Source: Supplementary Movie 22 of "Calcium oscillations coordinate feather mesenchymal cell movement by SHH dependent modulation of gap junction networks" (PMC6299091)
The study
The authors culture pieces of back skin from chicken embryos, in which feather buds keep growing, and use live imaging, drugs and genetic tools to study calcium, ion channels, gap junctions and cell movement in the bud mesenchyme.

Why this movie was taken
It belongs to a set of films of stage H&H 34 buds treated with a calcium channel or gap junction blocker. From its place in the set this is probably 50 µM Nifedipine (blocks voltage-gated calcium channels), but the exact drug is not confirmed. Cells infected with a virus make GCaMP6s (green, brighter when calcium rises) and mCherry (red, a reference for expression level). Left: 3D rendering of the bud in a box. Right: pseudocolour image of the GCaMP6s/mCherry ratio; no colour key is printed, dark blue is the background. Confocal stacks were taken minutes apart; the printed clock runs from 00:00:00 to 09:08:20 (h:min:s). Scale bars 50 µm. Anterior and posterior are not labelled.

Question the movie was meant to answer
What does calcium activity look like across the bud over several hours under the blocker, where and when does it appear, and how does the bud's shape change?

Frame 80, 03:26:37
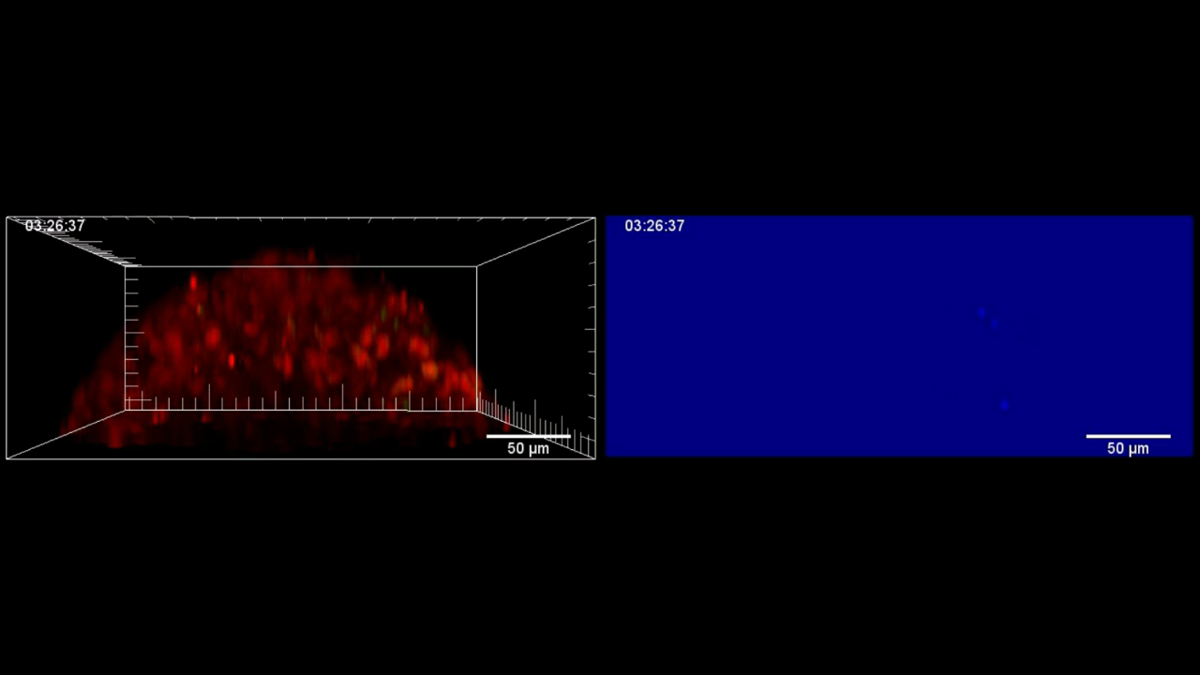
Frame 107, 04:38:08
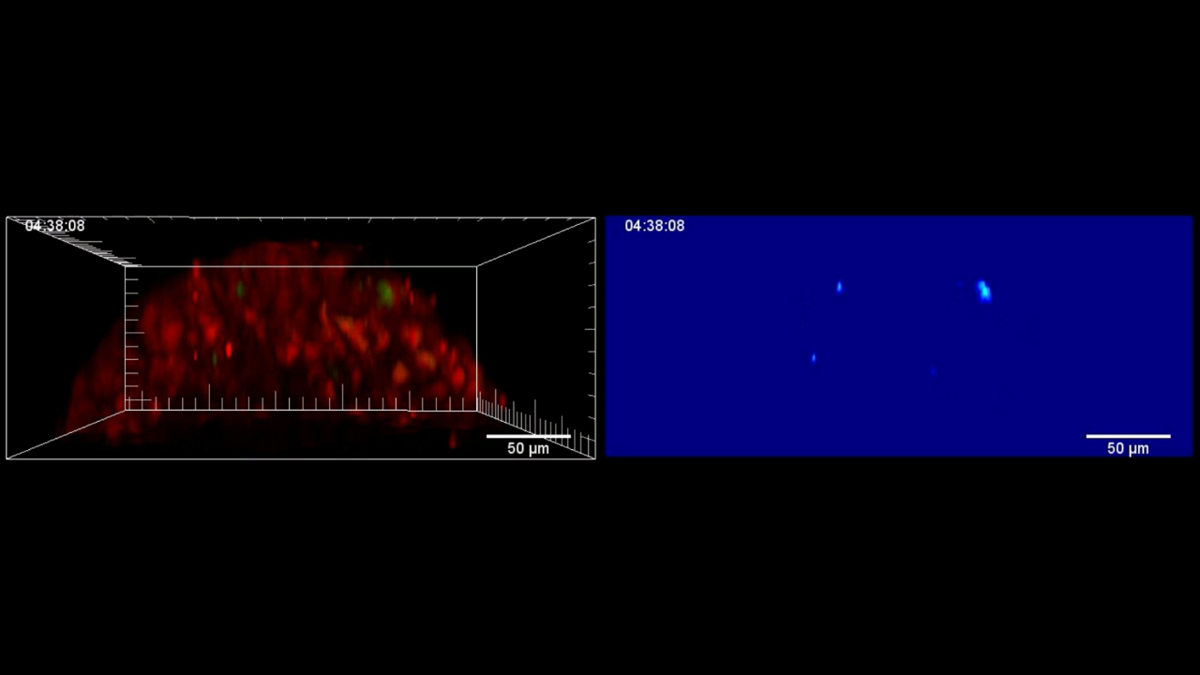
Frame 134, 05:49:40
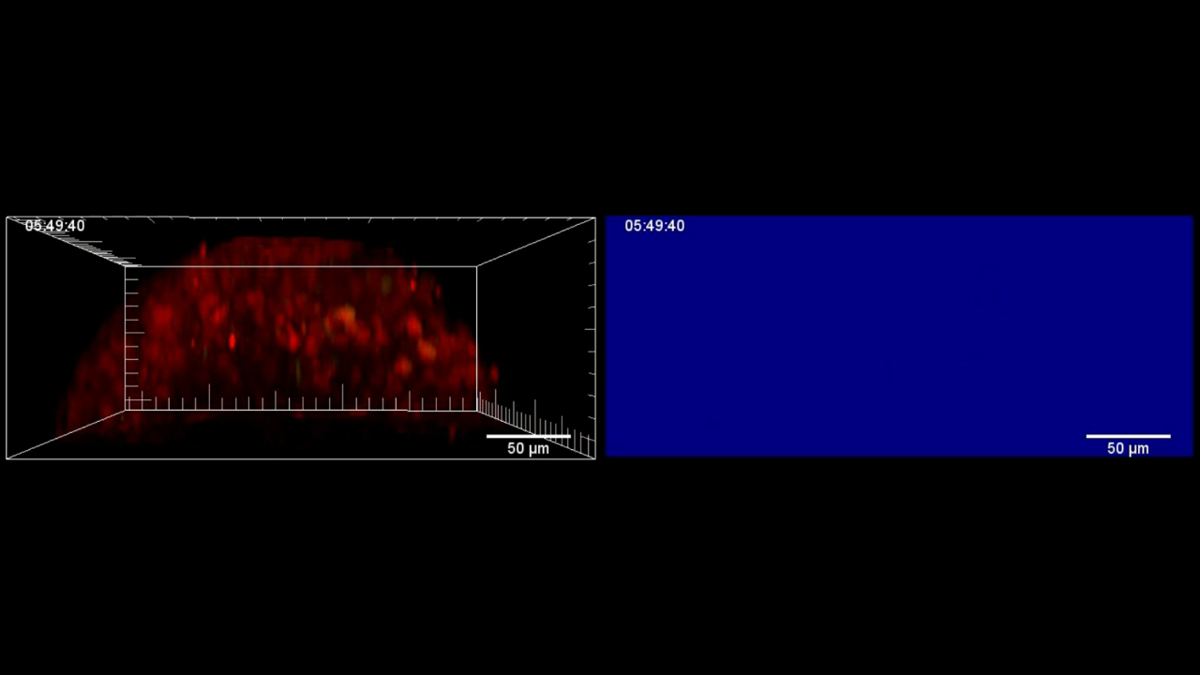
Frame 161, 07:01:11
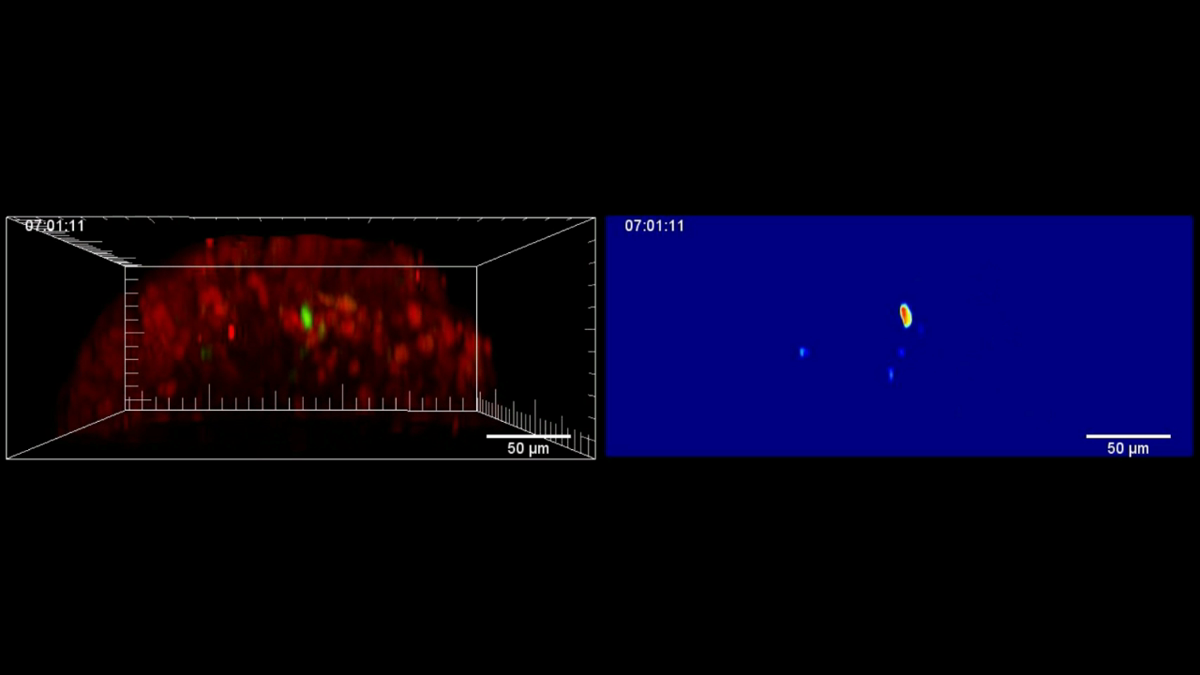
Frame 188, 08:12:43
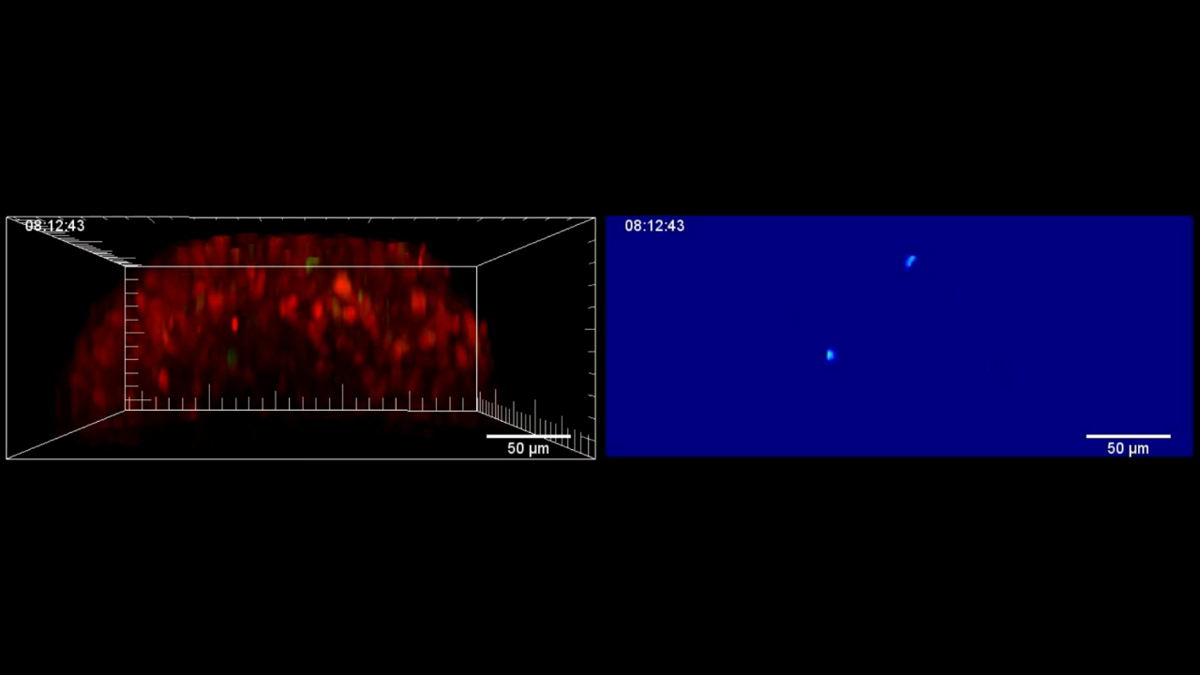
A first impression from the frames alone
The same cell may fire twice about 5 h 50 min apart: the basal cell of 3 h 18 min appears to be the lower flaring cell of 9 h 08 min. In the close-ups the basal cell that gains GCaMP6s at 3 h 18 min (frame 78) can be followed through most sampled stacks. It is broad and flat, then oblique, then compact and round by about 4 h 06 min. It rises beside the same two bright neighbours and later carries a tail below it (about 8 h 05 min). It reaches the place where the lower GCaMP6s rise appears at 9 h 08 min. The notes treat these as separate events. If the track is right, this is one healthy, well-expressing, long-silent cell that re-fires under the blocker. That argues against dying cells or weak mCherry as the source of all rises. The first event did not light the ratio map and the second did, so response size may differ. The shape change after the first rise could be coincidental. Store release or incomplete block as the cause is inference.

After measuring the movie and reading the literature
One cell flares twice under a calcium blocker
In one chicken feather bud treated with nifedipine, a calcium channel blocker, one well-labelled cell near the bud surface very probably shows a calcium rise at 3 h 18 min and a stronger one at 9 h 08 min, with a smaller rise about an hour after the first.

The question was whether one cell in a nifedipine-treated feather bud raised its calcium twice, almost six hours apart. It probably did. This is one cell in one bud, and the decisive test, tracking in the raw 3D stacks, cannot be run on these files.

In the side view a strongly mCherry-positive cell on the right flank brightens in green for one stack at 3:18 (23, 50, 19), with the green exactly over the red (Dice 0.88). The red cell can then be followed through all 45 stacks to the end, in steps of 5 px or less, with the nearest other peak at least 15 px away.

The last rise is the weak link. In the side view its green is displaced from the red cell (Dice 0.54, chance overlap 6%), so another cell in front or behind could have produced it. The authors' XY section of the bud argues against that. A red cell enters the section at about 4:22, stays to the end and turns green in the last stack (Dice 0.71, chance 0.45%). Two cells flare in that stack, but the section cell matches the lower one: both brighten at 4:22 when the upper one does not, and it stays dark at 8:44, when the place of the upper one is green. Against this, the red traces in the two views do not correlate, and the green correlation (0.71) was not detrended. From 3:18 to 4:22 only the side view is available.

Some wording needs changing. The cell has a smaller rise at 4:22 and perhaps raised green in the first half hour, so it was not fully silent. It was compact before the first rise, then oblique, then compact, so rounding up is not shown to be a response. The last rise has about twice the peak green, and only it lights the ratio map.

What does it mean? Steady mCherry for nearly six hours argues against death or weak labelling as the source of the first rise, in this cell only. Re-firing is rare: 1 of 82 bright tracks here, and 1 of the 5 with any rise; 2 of 82 under PMA, perhaps one cell; 7 of 99 in the control, 3 at a stricter threshold. It is not special to nifedipine. The cell lies roughly 8 µm from the labelled outline and may be epithelial, where the drug need not matter. Store release, CRAC entry and incomplete block are all untested.

The paper already notes sparse transients under nifedipine but follows no single cell. In embryonic kidney mesenchyme, 50 µM nifedipine leaves repeated, store-driven transients almost unchanged. What is left as new is one traced feather bud cell.

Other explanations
1. A different cell overlapping in projection at 9:08: about 10%. For: 3D Dice 0.54, P=0.064; red traces uncorrelated. Against: the rise lies on an mCherry cell in the XY section (Dice 0.71, P=0.0045) that shares the f102 brightening.
2. Identity swap between 3:18 and 4:22: about 8%. For: projection only, the shape turns oblique at 3:26-3:42. Against: steps 5 px or less, next peak 22 px or more away, steady mCherry, same neighbours.
3. Illumination or display artefact in the last stack: about 2%. Against: the orange neighbour stays at 8.9 and mean red is unchanged.
4. Dying cell: unlikely for the first rise, since mCherry stays steady for nearly 6 h after it. Not excluded for the last rise, where the movie ends. The paper reports no significant apoptosis increase.
5. The cell is epithelial or just beneath the epithelium: open, 40-50%. Its centre is about 8 µm from the labelled outline at one threshold (unstable at higher ones). The paper says KCl raised calcium in mesenchyme and not epithelium, so VGCC block need not affect such a cell.
6. Weak mCherry as the source of flares: does not hold for this cell; it does for others, such as the 6:37 green blob (red contrast -17.7).

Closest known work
Nearest, PMC6404591 (opened by passages): in explanted embryonic rat kidney, most mesenchymal cells fire repeated irregular ER-dependent transients, and 50 µM nifedipine has little or no effect. Same: repeated nifedipine-resistant transients in single embryonic mesenchymal cells at the same dose. Differs: organ, species, minutes against hours, frequent against rare; it tests the mechanism.
Source, PMC6299091 (opened by passages): sparse residual transients under nifedipine; no re-firing cell or interval found.
PMC11161087 (opened, keyword search, no match): gap junctions in feather patterning.
PMC5919969 (abstract only): calcium transients in mouse epidermal cells.
Left as new: one feather bud cell traced through two, probably three, rises in about six hours under nifedipine.

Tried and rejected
3D overlap at 9:08 alone: not enough (P=0.064), so the XY section was used. Field shift as the cause of the green offset: stack-to-stack red shifts are 1 px or less. The 6:37 green blob as the later cell: it lies 20 px above and is mCherry-poor. Division: no splitting of the tracked peak seen, though a tail and short double lobes appear after about 8 h. Edge distance at higher thresholds failed (0). A first survey (5 of 86 tracks with rises) also flagged the orange neighbour in two stacks four apart; a check did not count it as re-firing. The surveys follow mCherry-bright tracks only, miss mCherry-poor firing cells, and may merge cells in projection. Detrended correlation of section and 3D traces: not run.

